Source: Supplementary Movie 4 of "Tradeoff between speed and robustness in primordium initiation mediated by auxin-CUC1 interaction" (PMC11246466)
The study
The authors live-image young Arabidopsis flower buds (floral meristems) on dissected, cultured inflorescences, and compare genotypes to ask how the plant hormone auxin and the boundary transcription factor CUC1 relate to the initiation of sepals, the outermost floral organs.

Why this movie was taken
It is one of a set following auxin signalling in single buds of different genotypes. This bud is 5mCUC1, which carries a CUC1 construct with a mutated miR164 target site, so that the microRNA no longer represses it. Left panel: DR5::3xVENUS-N7 (cyan), a nuclear-localised reporter of auxin signalling. Right panel: the same DR5 signal merged with chlorophyll autofluorescence (magenta), which shows bud shape. Confocal imaging; time points are 6 h apart. The printed clock runs from -18 h to 60 h, with 0 h set as the beginning of floral stage 2. Parts of neighbouring tissue are also in view. Scale bar 25 µm.

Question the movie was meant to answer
Where in the bud is auxin signalling seen, and how does its pattern change over time in this genotype?

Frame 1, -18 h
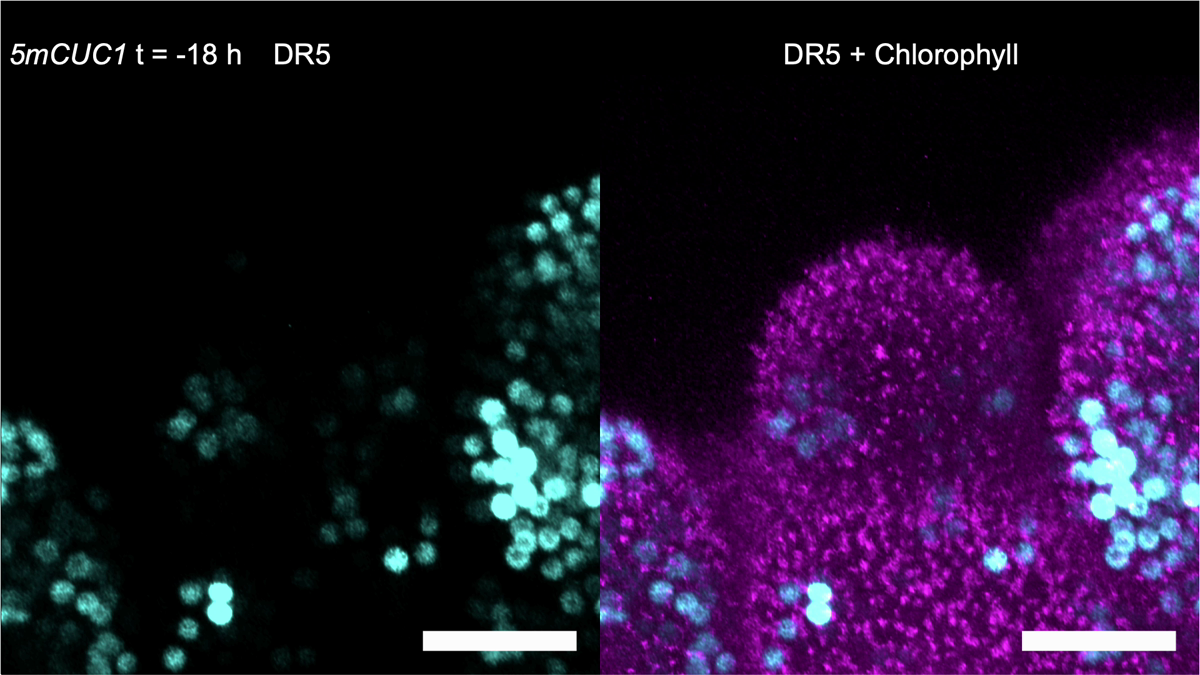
This young Arabidopsis floral meristem is a dome of dividing cells that will later form sepals around its rim. In wild-type buds, auxin, moved from cell to cell by PIN carriers, typically builds up at four regularly spaced rim positions and promotes sepal outgrowth there, while CUC1, a NAC transcription factor, marks the boundaries between organs. The microRNA miR164 normally limits CUC1 transcripts. In 5mCUC1 that brake is lost, so CUC1 may be too abundant or present in too many cells, and the movie tests whether auxin signalling still settles into an orderly pattern.

At 18 h before stage 2, the bud is a smooth dome without visible sepal primordia. Its auxin response is weak and confined to the flanks: a small cluster of nuclei carries DR5 on one side, a fainter, sparser group lies on the other, and the crown is almost silent. This could be the lateral signalling expected in an early bud, so it does not yet reveal a CUC1 effect. Adjacent tissue contains much stronger DR5 nuclei, so the reporter works and the bud's low signal probably reflects weak auxin response. Because DR5 reports transcriptional output through a fluorescent protein that must accumulate, it lags behind auxin and does not measure its concentration directly.

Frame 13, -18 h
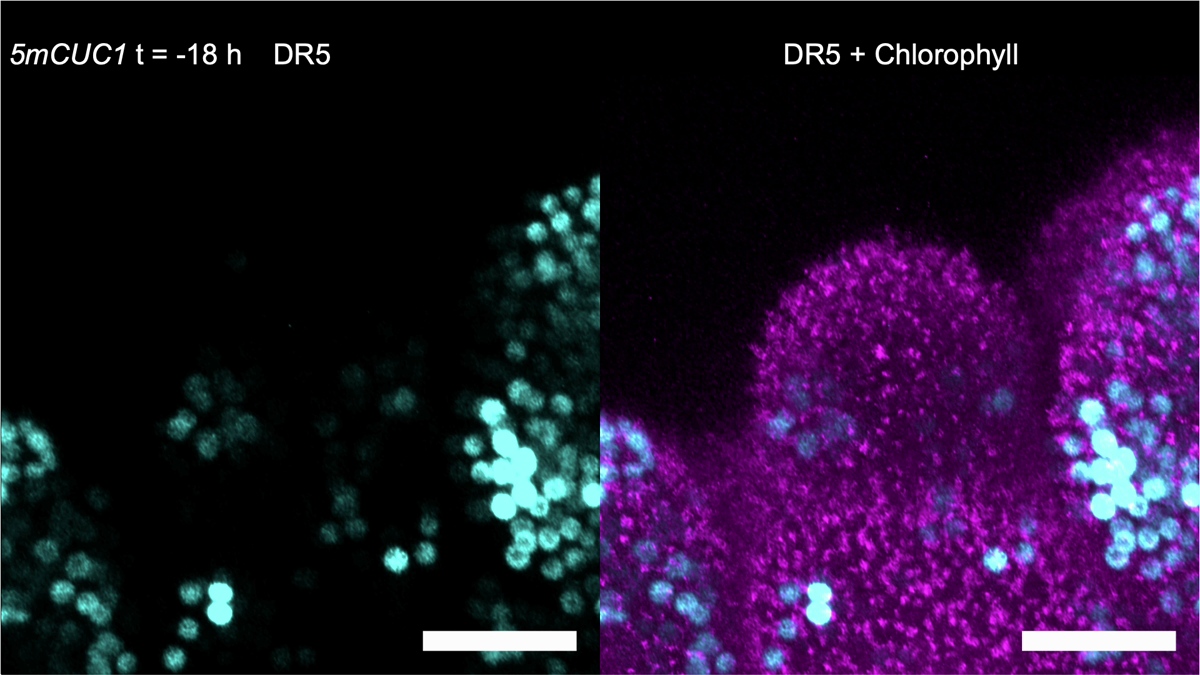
The bud has not moved on: the clock still reads -18 h, and every DR5-positive nucleus keeps its place and brightness, so this is the same time point shown again rather than evidence that auxin signalling is stable. The baseline stays as described, with a weak cluster of responding cells on one flank, a fainter group on the other and a nearly silent crown. Whether excess CUC1 changes where or when cells respond to auxin can only be judged once the next 6 h step shows if these flank groups strengthen, spread or fade.

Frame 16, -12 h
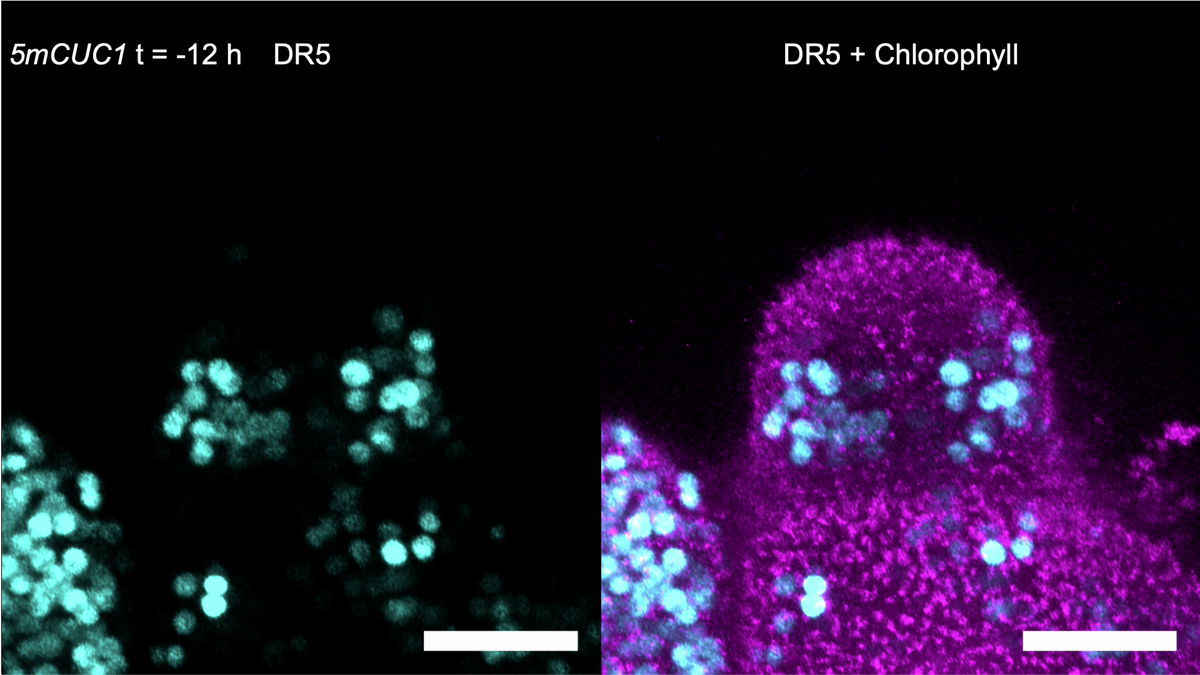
The bud's auxin response has switched on strongly in two opposite flank domains. Over 6 h both sparse groups become clusters of bright DR5 nuclei, and the group that was fainter has caught up with the other. Cells between them respond faintly or not at all, and the crown stays nearly silent. The rise is not unique to this bud, because the remaining neighbouring bud and two cells just below one flank also brighten. A general imaging gain is still unlikely: moderately bright nuclei below the other flank dim by 10 to 25%.

PIN transport probably now directs auxin into both flanks, though greater auxin sensitivity or reporter build-up from earlier signalling could contribute. The dome shows no sepal bulges, so the response precedes visible outgrowth. Two paired domains fit ordinary early patterning: in wild type, DR5 typically forms two lateral maxima before the outer and inner sepal sites appear (PMC12092670), and the study's wild-type bud already has both at this age. Excess CUC1 has therefore not clearly disrupted the pattern.

The large neighbour on one side is gone, probably dissected away; wounding could affect auxin, but DR5 also rose on the far flank.

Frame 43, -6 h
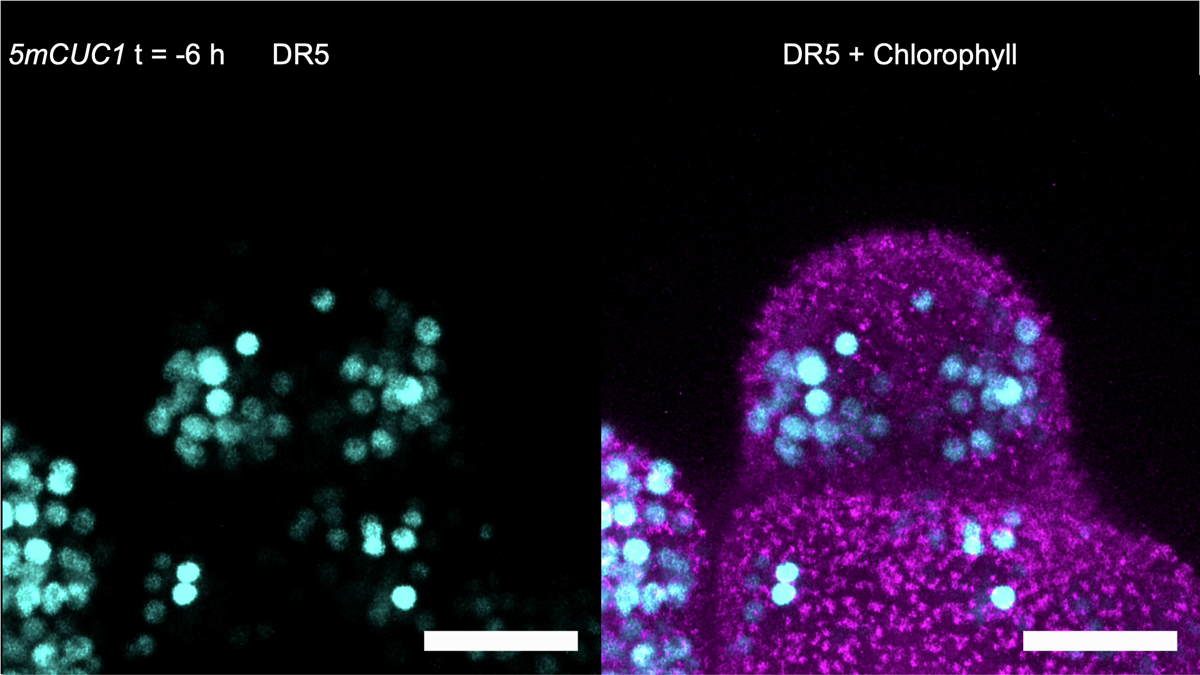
The bud keeps its two opposite auxin-response domains, but cells within and just outside them now differ more from one another. On one flank, a few nuclei carry much stronger DR5 than their neighbours, while many in both domains are dimmer than 6 h ago. Two isolated nuclei have also lit up higher on the dome, one of them on the side away from the tissue below, amid nearly silent cells.

If PIN transport alone were gathering auxin there, a graded patch would be expected. Lone responders instead suggest that cells differ in auxin sensitivity or transcriptional output, although a small, new maximum could start this way. Young wild-type buds also show random patches of strong DR5, mainly from cell-intrinsic noise (PMC12092670), so scattered cells at this age are not in themselves a sign of excess CUC1.

The dimming may reflect reduced response or reporter dilution as cells grow. It is not confined to the bud, since moderately bright nuclei below it lose a third to a half of their signal and the neighbouring bud fades too, so a general signal loss could contribute. The dome is slightly broader, still without sepal bulges.

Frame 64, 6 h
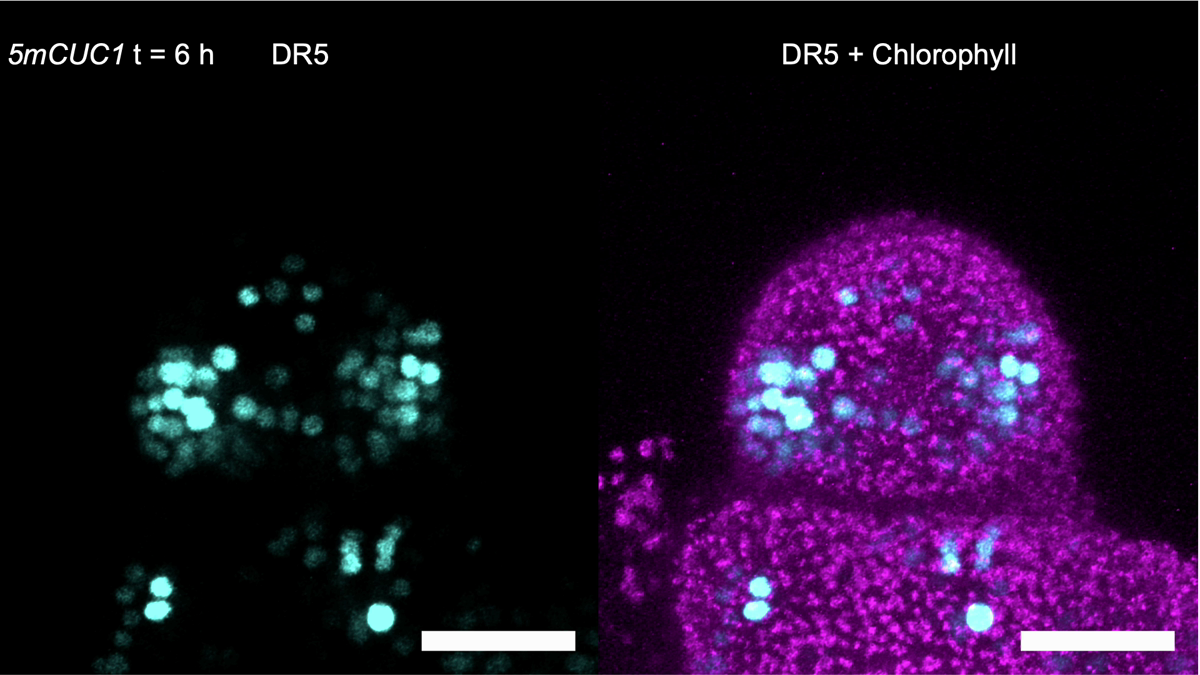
The bud keeps its two lateral auxin-response domains into stage 2, while cells outside them begin to respond. By 0 h more flank nuclei carry strong DR5, especially on one side, and this holds at 6 h, so the earlier dimming was not a lasting decline. The bright "isolated" nucleus beside that flank now looks like the domain's upper edge.

Between 0 and 6 h, the single responder on the dome's far side is replaced by a small, loose group of mostly weak nuclei. A faint row that reaches inward from one flank at 0 h extends by 6 h across the cells low between the flanks. Division could add a nucleus or two, but the wider spread suggests new response. These cells may foreshadow the remaining sepal positions, or they may reflect diffuse signalling under excess CUC1.

The dome has widened and its crease with the tissue below is clearer, yet no sepal bulges. The remaining DR5-rich neighbour is gone at 6 h, leaving fragments consistent with dissection, so wounding could contribute to the latest change.

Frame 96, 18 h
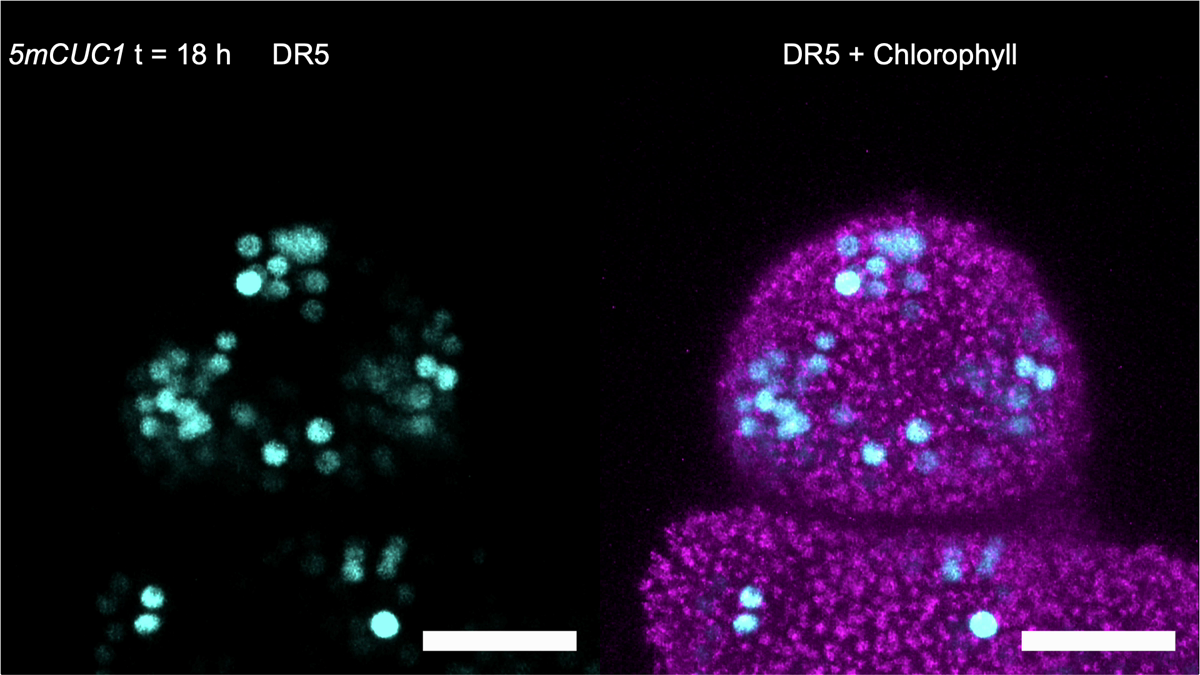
The bud now has auxin response at four sites around a silent centre, close to the four-sepal layout known from wild type. The group on the dome's far rim and the weak row opposite it, facing the tissue below, strengthen by 12 h and hold at 18 h. The silent centre is probably the summit, seen obliquely. In the study's wild-type bud the far-rim site starts only at about 18 h and the near-rim site at about 30 h, so here both come early on the shared clock, though with one bud of each genotype.

Some of the new nuclei come from division. The bright nucleus at one flank's upper edge becomes a diffuse, cell-sized patch at 12 h and then two dimmer nuclei. A far-rim cell does the same, as expected when mitosis releases the nuclear reporter. Brightening of single nuclei still indicates a rising response.

Both flanks dim, perhaps through dilution or auxin shared among more sites. The newer sites are small and uneven, and sepal bulges remain unclear, so excess CUC1 has not prevented an approximately fourfold pattern here.

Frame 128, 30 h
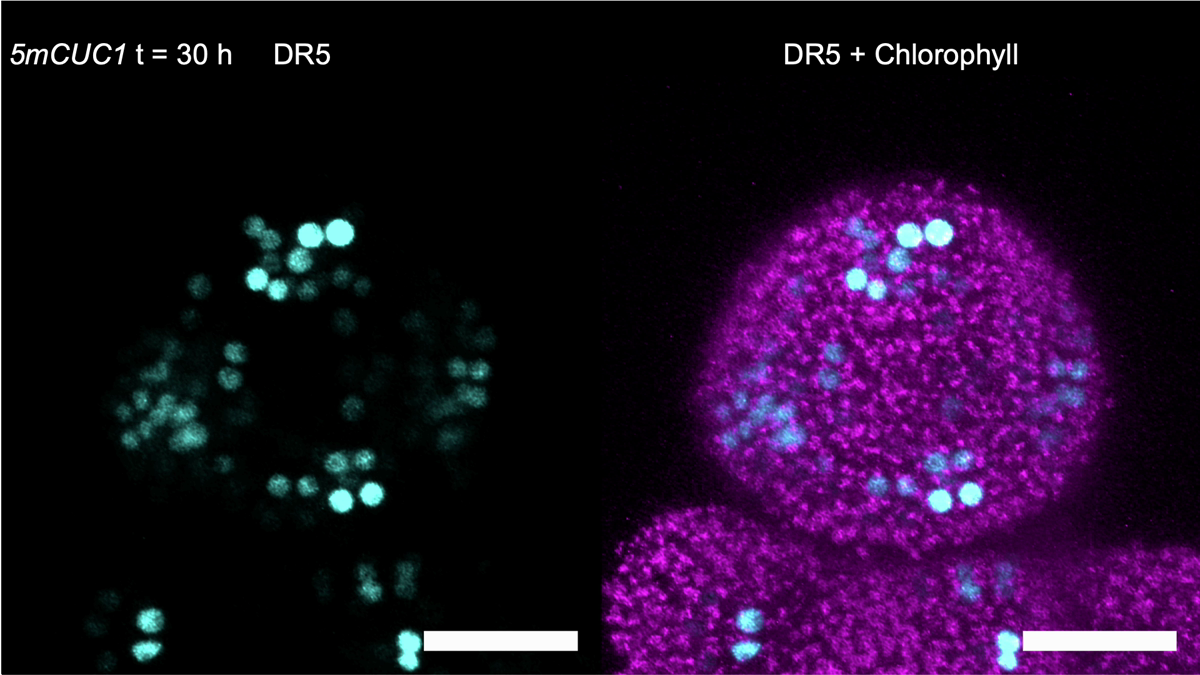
The bud holds four auxin-response sites, but the balance shifts: the far-rim and near-rim sites gain strongly responding nuclei while both flanks keep fading. Most of this happens by 24 h, much of it through division. The diffuse far-rim patch resolves into two very bright nuclei, and its bright neighbour becomes two smaller ones. On the near rim, three nuclei become three pairs. By position, the two brighter parents give dimmer pairs, whereas the dim one gives the brightest pair, so the response probably rose in that lineage rather than merely being inherited.

From 24 to 30 h the pattern mostly persists, with one more far-rim nucleus apparently splitting.

Divisions thus enlarge responding groups from few founder cells, which can leave them patchy. The flank decline may reflect dilution, reduced signalling or greater depth as they curve away. The dome widens and its centre stays nearly silent, yet no distinct sepal bulges are visible.

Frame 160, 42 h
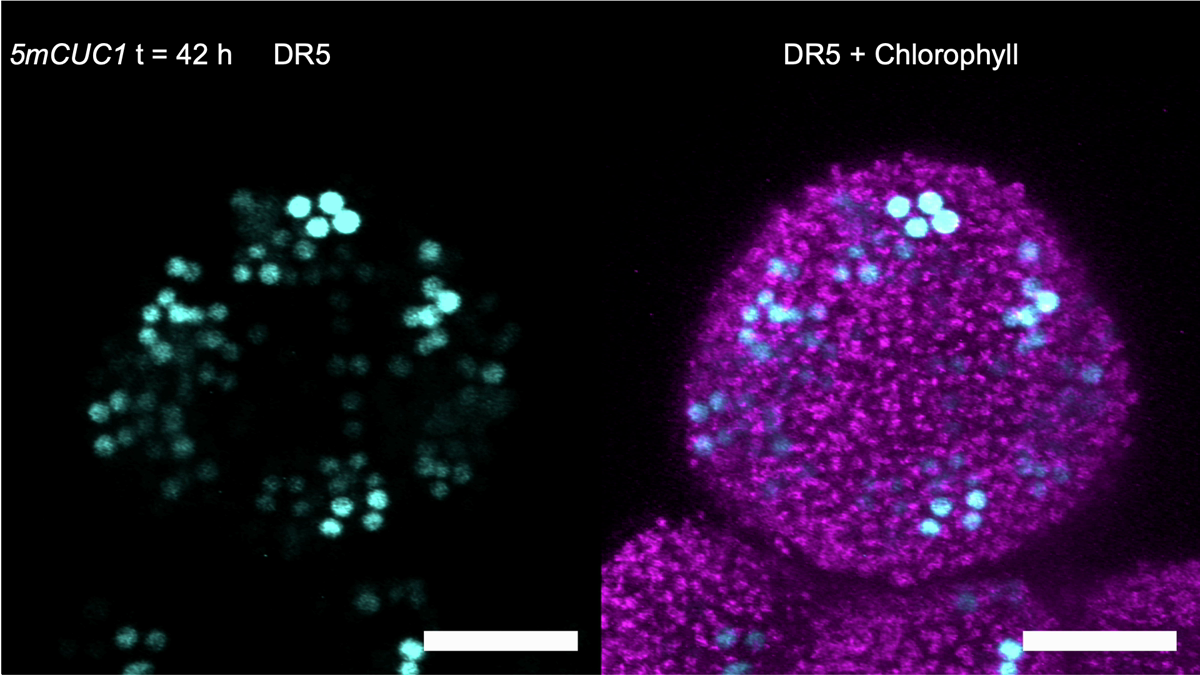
The bud adds auxin-response sites to its original four: over 12 h, and mostly after 36 h, cells in the gaps between the far rim and each flank switch on DR5 strongly. One gap already holds a few weak nuclei at 36 h, while the other is almost silent, yet both carry bright clusters by 42 h. Nuclei in the tissue below dim meanwhile, so this is probably local new response. One flank has thinned to scattered, weak nuclei; on the other, the outermost nuclei brighten modestly after 36 h. A faint group appears between one flank and the near rim.

Division explains other changes. The brightest far-rim pair becomes three, then four nuclei that remain very bright, whereas the near-rim pair becomes four smaller nuclei, some of them dimmer, as expected if daughters share the reporter.

The fourfold layout is overlaid rather than erased. The study's wild-type bud keeps its gaps nearly silent throughout, even once it is wider than this one (about 80 against 75 µm), so bud size alone does not explain the new sites. In Cardamine 5mCUC1 flowers DR5 foci form in every inter-sepal boundary (PMC12451245), so excess CUC1 may draw PIN-driven auxin flow into such positions here too. The centre stays weak, and no distinct sepals are visible.

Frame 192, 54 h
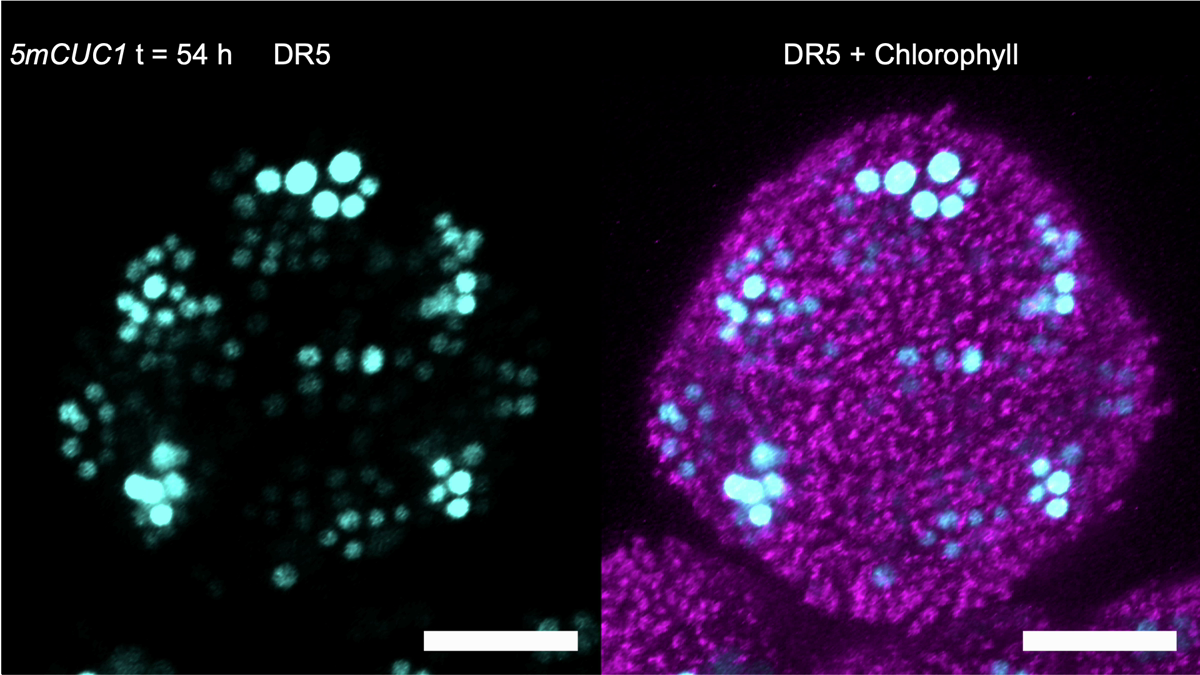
Auxin response now fills the remaining gaps: by 48 h strong DR5 clusters have appeared between both flanks and the near rim, where cells were weak at 42 h. These persist at 54 h alongside the older gap clusters, so the four gap sites alternate with the original four. The far rim stays strongest and the near rim fades; one flank remains weak, while the outermost nuclei of the other brighten steadily. The lack of general brightening favours local auxin redistribution or altered sensitivity.

One bright far-rim nucleus becomes a diffuse, cell-sized patch at 48 h, then probably two nuclei, consistent with mitosis. Other nuclei nearby remain or become bright, so division does not explain the whole response. Near the centre, one nucleus lights up at 48 h and joins a short row by 54 h. Wild-type buds typically gain inner-whorl DR5 late in stage 2 (PMC12092670), so this row may mark inner organs.

The growing bud becomes angular, its corners roughly matching the original sites, perhaps the first uneven outgrowth. The gap clusters lie on about the same ring as those sites. Arabidopsis petal sites normally show DR5 on the meristem inside the sepal whorl, whereas Cardamine petals use the gaps between sepals (PMC12451245). They could therefore be inter-sepal signalling shifted outward by excess CUC1, petal sites, or extra sepal sites. No distinct sepals are visible.

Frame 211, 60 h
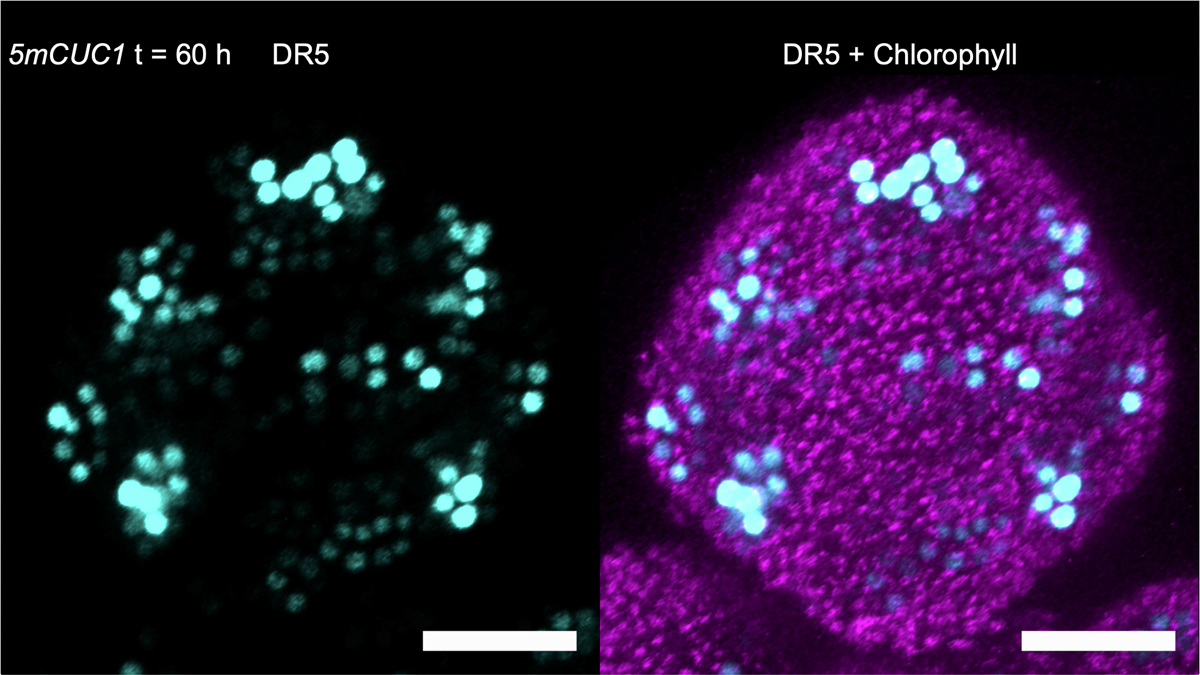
The bud keeps its eight auxin-response sites, but the flanks revive and more central cells join in. Each flank now has at least one strongly responding nucleus near its tip, so the earlier flank fading was not a permanent shutdown. In the middle, the brightest nucleus gives a dimmer pair, while a barely visible cell beside it becomes bright. Division cannot explain that rise, which suggests new auxin response, perhaps preparing inner organs.

On the far rim, three bright nuclei become pairs and another turns into a diffuse, cell-sized patch, probably in mitosis. The daughters stay very bright, so DR5 expression probably continues there, whereas the near rim gains nuclei but dims.

The bud is more angular, with shallow indentations beside the flanks and corners at the original four sites. This favours those sites as the outgrowth positions and the gap clusters as between-organ signalling. No separate sepals are visible by 60 h, but this does not show that excess CUC1 blocks outgrowth: the study's wild-type bud has none at 60 h either, and is still rounded with a silent centre. In wild type, sepal primordia emerge only at stage 3, after inner-whorl DR5 appears (PMC12092670), so this bud may be further along on the shared clock.

